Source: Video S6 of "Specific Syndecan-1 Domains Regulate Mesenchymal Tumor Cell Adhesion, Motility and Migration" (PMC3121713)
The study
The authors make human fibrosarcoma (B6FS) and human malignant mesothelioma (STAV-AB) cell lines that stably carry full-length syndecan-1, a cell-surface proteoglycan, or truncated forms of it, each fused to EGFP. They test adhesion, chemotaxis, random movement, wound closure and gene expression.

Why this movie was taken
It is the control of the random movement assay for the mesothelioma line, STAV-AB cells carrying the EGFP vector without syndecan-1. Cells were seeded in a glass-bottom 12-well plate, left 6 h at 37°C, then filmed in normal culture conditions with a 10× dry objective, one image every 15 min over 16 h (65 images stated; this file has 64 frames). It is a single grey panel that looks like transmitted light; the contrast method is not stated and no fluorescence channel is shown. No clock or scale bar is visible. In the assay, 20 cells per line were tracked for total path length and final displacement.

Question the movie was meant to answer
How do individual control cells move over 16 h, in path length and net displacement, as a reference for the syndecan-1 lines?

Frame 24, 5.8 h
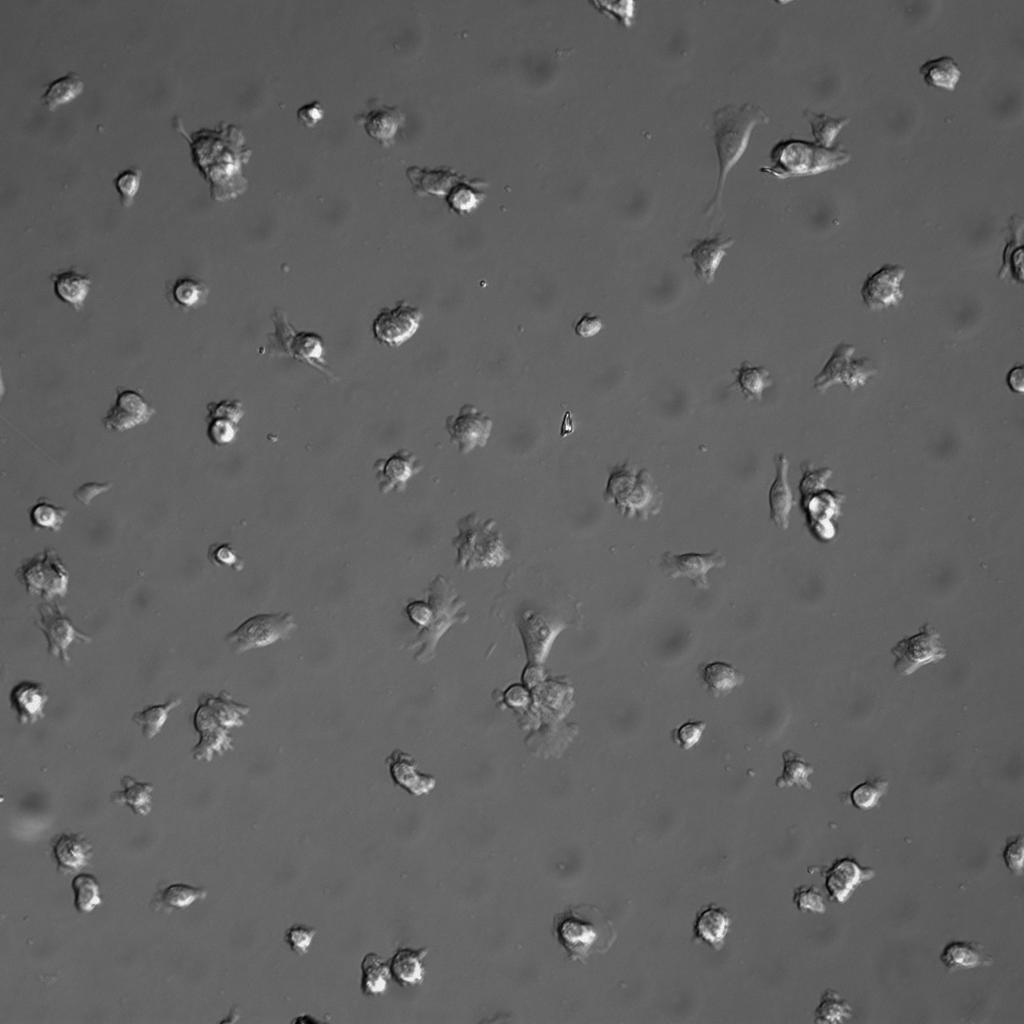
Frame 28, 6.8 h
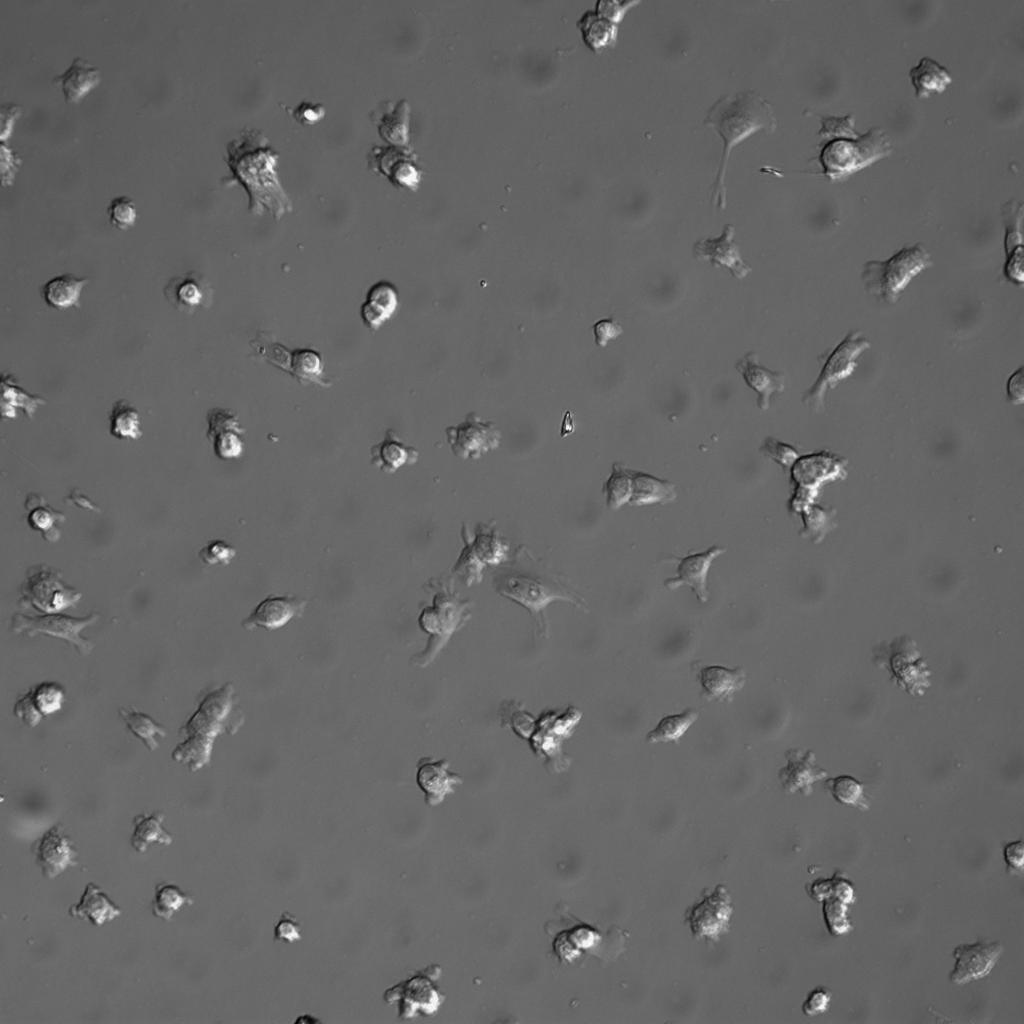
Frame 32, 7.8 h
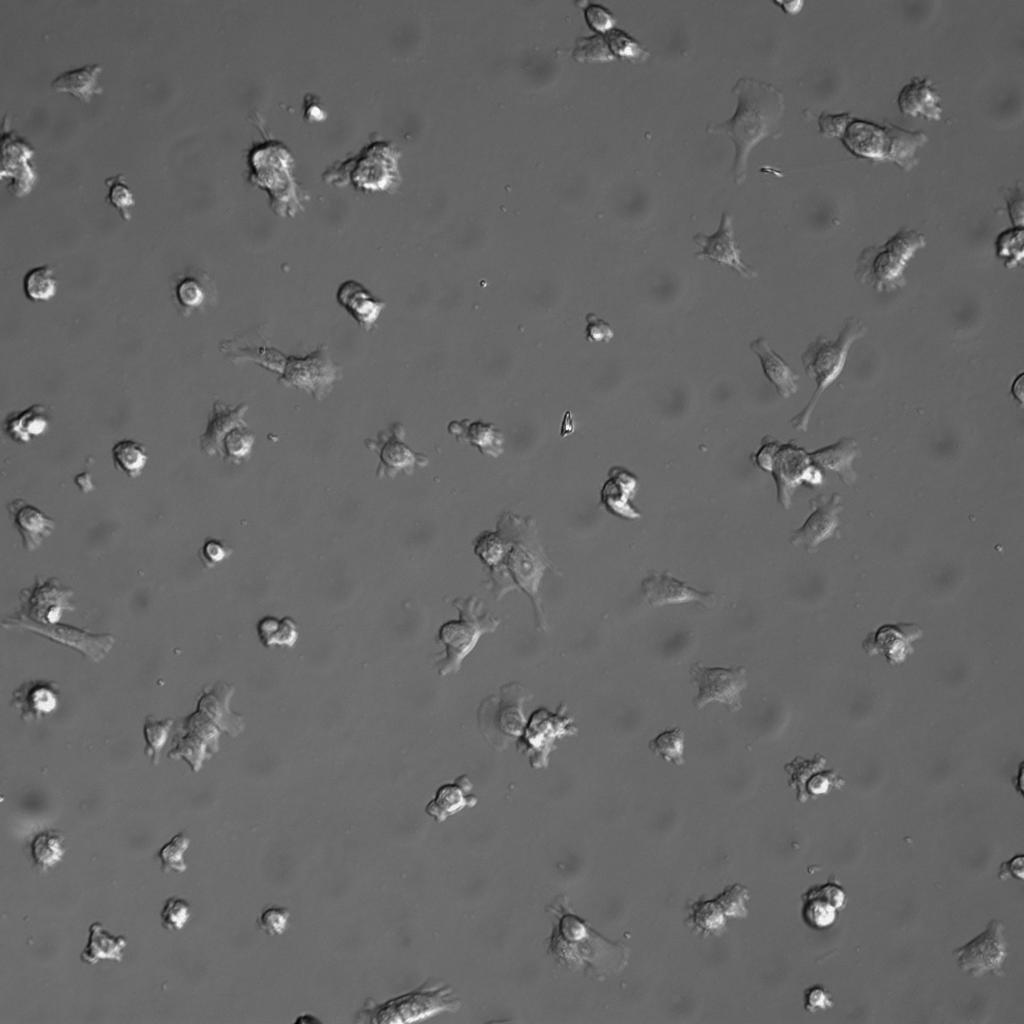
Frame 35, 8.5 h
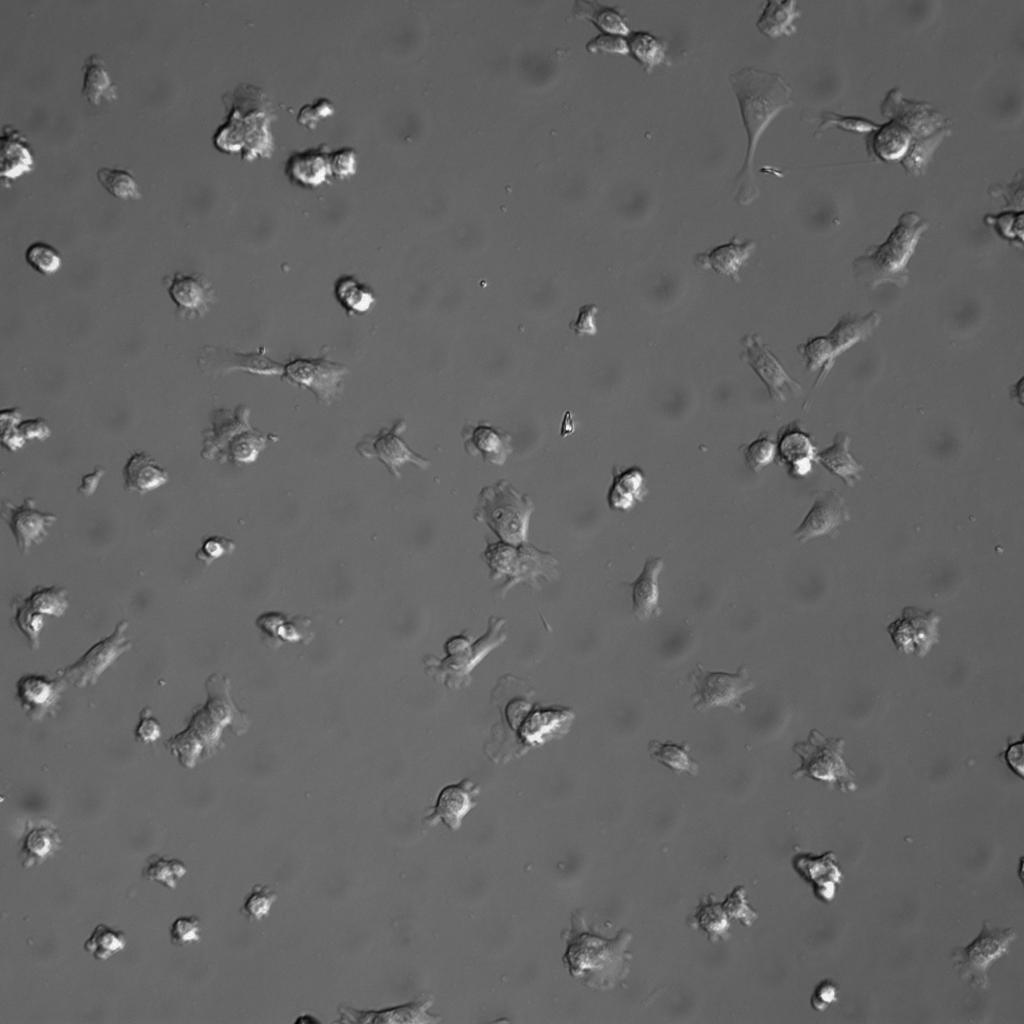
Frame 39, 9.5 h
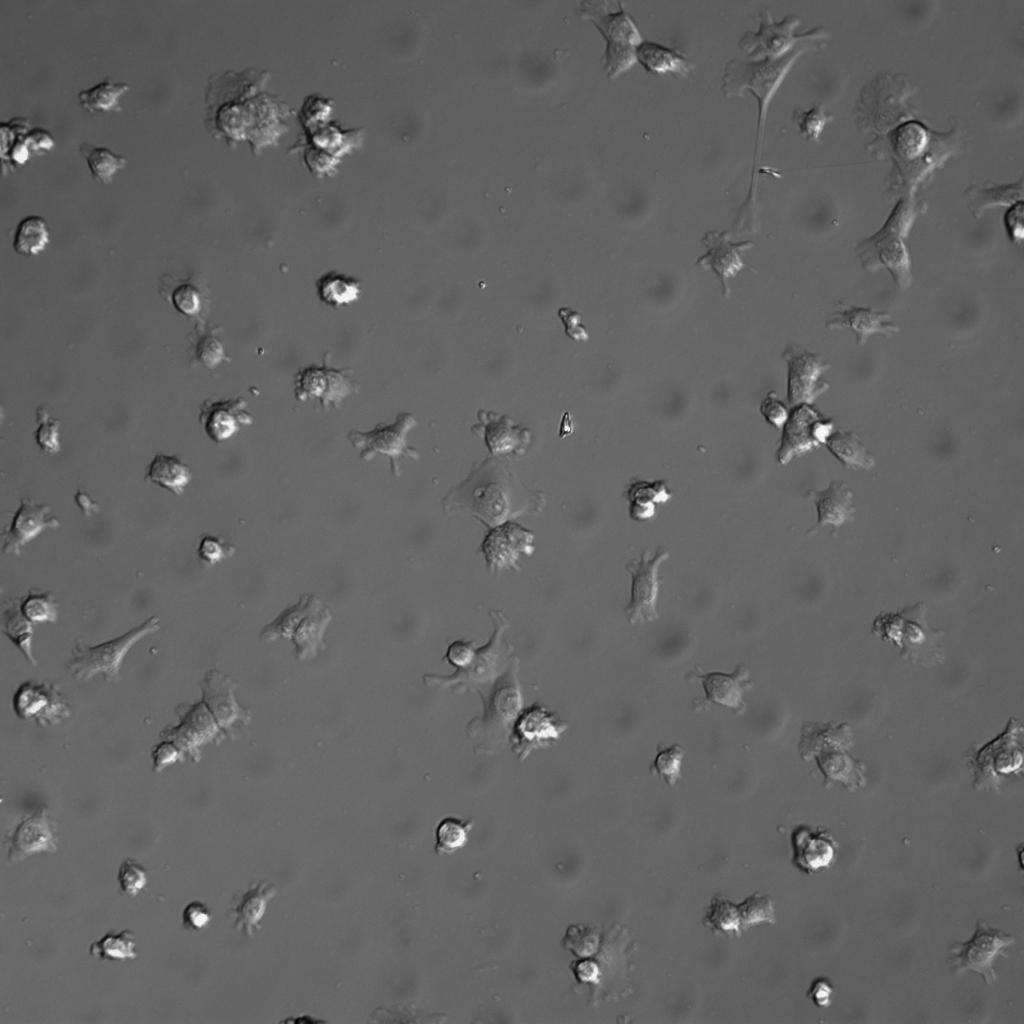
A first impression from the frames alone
A severed cell foot keeps changing shape for more than ten hours. The foot is free of its thread from about 5.2 h. It is then a crescent, a small rounded body and an elongated sliver by turns, shifts relative to stationary debris, and still alters shape at 15.8 h. Anucleate cell fragments are known to move, but lasting this long without visible disintegration, after arising spontaneously by tail severing, is notable. It implies a resealed membrane and lasting energy supply, if it truly lacks a nucleus.

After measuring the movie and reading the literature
A severed cell tail keeps crawling for hours
One migrating mesothelioma cell left its tail tip behind on a thread, and after the thread appeared to part, this piece, probably without a nucleus, kept changing shape and wandering over the glass for the remaining ten and a half hours of film.

What cannot be tested comes first. The movie has no nuclear or mitochondrial marker, so the absence of a nucleus, a sealed membrane and an energy supply are inferences. Two numerical attempts to locate the break in the thread were inconclusive; the break near frame 22 is judged by eye.

What is seen is one object. A spindle-shaped mesothelioma cell crawls out of the field during the first three hours while its tail thins to a thread ending in a small foot. The foot is already flexing while tethered. From frame 22 to the last frame it is fan, crescent, sliver and compact body by turns.

The stage drifts before frame 19 and is steady to about 2 px afterwards. In 40 of 43 usable frames the piece takes a median step of 5.6 px, covers about 237 px and ends 54 px from its start, with several changes of direction. Static particles in the same field step about 1 px and end within 1-2 px of their start. Measured identically, the piece's aspect ratio varies with SD 0.38 against 0.07 for a debris speck. Drift, flow and focus do not explain this.

Some measurements weaken the reading. The outline shrinks by about 17%, and shape variation dips mid-way before returning. The piece has about 60% of the outline of two small rounded cells, so size does not exclude a nucleus; the case rests on its birth as a tail tip.

Five other movies gave no second free fragment, with limited search power. No frequency and no link to syndecan-1 can be claimed.

The source paper tracks whole cells and its Figure 4 plots only their means. The kind of event is known: PMC11906356 describes blebbisomes, parts of motile cells left attached after one retraction, joined by a nanotube, freed when it is severed, then motile, without a definable nucleus and active for days. Survival for ten hours is therefore expected. What remains is a single earlier, unremarked case in a mesothelioma line, identified by resemblance. The turn-back after touching a neighbour near frame 60 is one event. Nuclear and mitochondrial dyes at one-minute intervals would test its identity.

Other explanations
1. Passive debris, flow, drift or focus: against, static particles in the same registered field step about 1 px, net 1-2 px, aspect SD 0.07. About 2%.
2. A nucleated piece: the tail-tip birth speaks against it and one nucleus-like body is seen in the departing cell, but size does not settle it. About 6%.
3. Still moved by an unseen tether or by neighbours: it leaves the line of the thread and later moves the other way, mostly with no neighbour touching; the contact near frame 60 could have pulled it briefly. About 3%.
4. A slowly dying piece: its shrinkage and rounder mid-phase fit; renewed elongation in frames 55-64 and continued movement speak against imminent death. Not excluded; about 10%, overlaps with the main reading.

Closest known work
PMC11906356 (opened; Nat Cell Biol 2025, blebbisomes), the nearest: DIC time-lapse shows one retraction event leaving a piece attached, joined by a membrane nanotube and released when it is severed; pieces are motile, lack a definable nucleus, hold functional mitochondria and interact for days; several cancer and normal cell types. Left as new: one unmarked case in a mesothelioma line, filmed in 2011, with lobes, crescents and slivers at 15-min sampling; rapid blebbing untestable here.
PMC7500557 (opened): cites enucleated cells polarising and migrating in 2D; artificial enucleation.
PMC4552846 (abstract only): microneedle-cut anucleate Dictyostelium pieces bleb.
PMC13419584 (abstract only): motile anuclear neutrophil cytoplasts.
PMC10136721 (abstract only): large vesicles from mesothelioma lines, proteomics.
From memory only, not found: Albrecht-Buehler 1980, moving fibroblast fragments.

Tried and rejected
Thread-end measurements: inconclusive twice. First debris control mis-seeded, replaced. A second granule's template track jumped; by eye it is still in frames 53-59. Aspect ranges printed in a check used wrong columns; a check replaces them. Small size as proof of no nucleus: rejected. S7 sliver, frames 16-64: appears suddenly away from any cell and hardly changes, likely settled debris. Other S7-S10 candidates: debris, shadows, lamella edges. My earlier net of about 52 px is corrected to 54 px. No micrometres given; no scale stated.

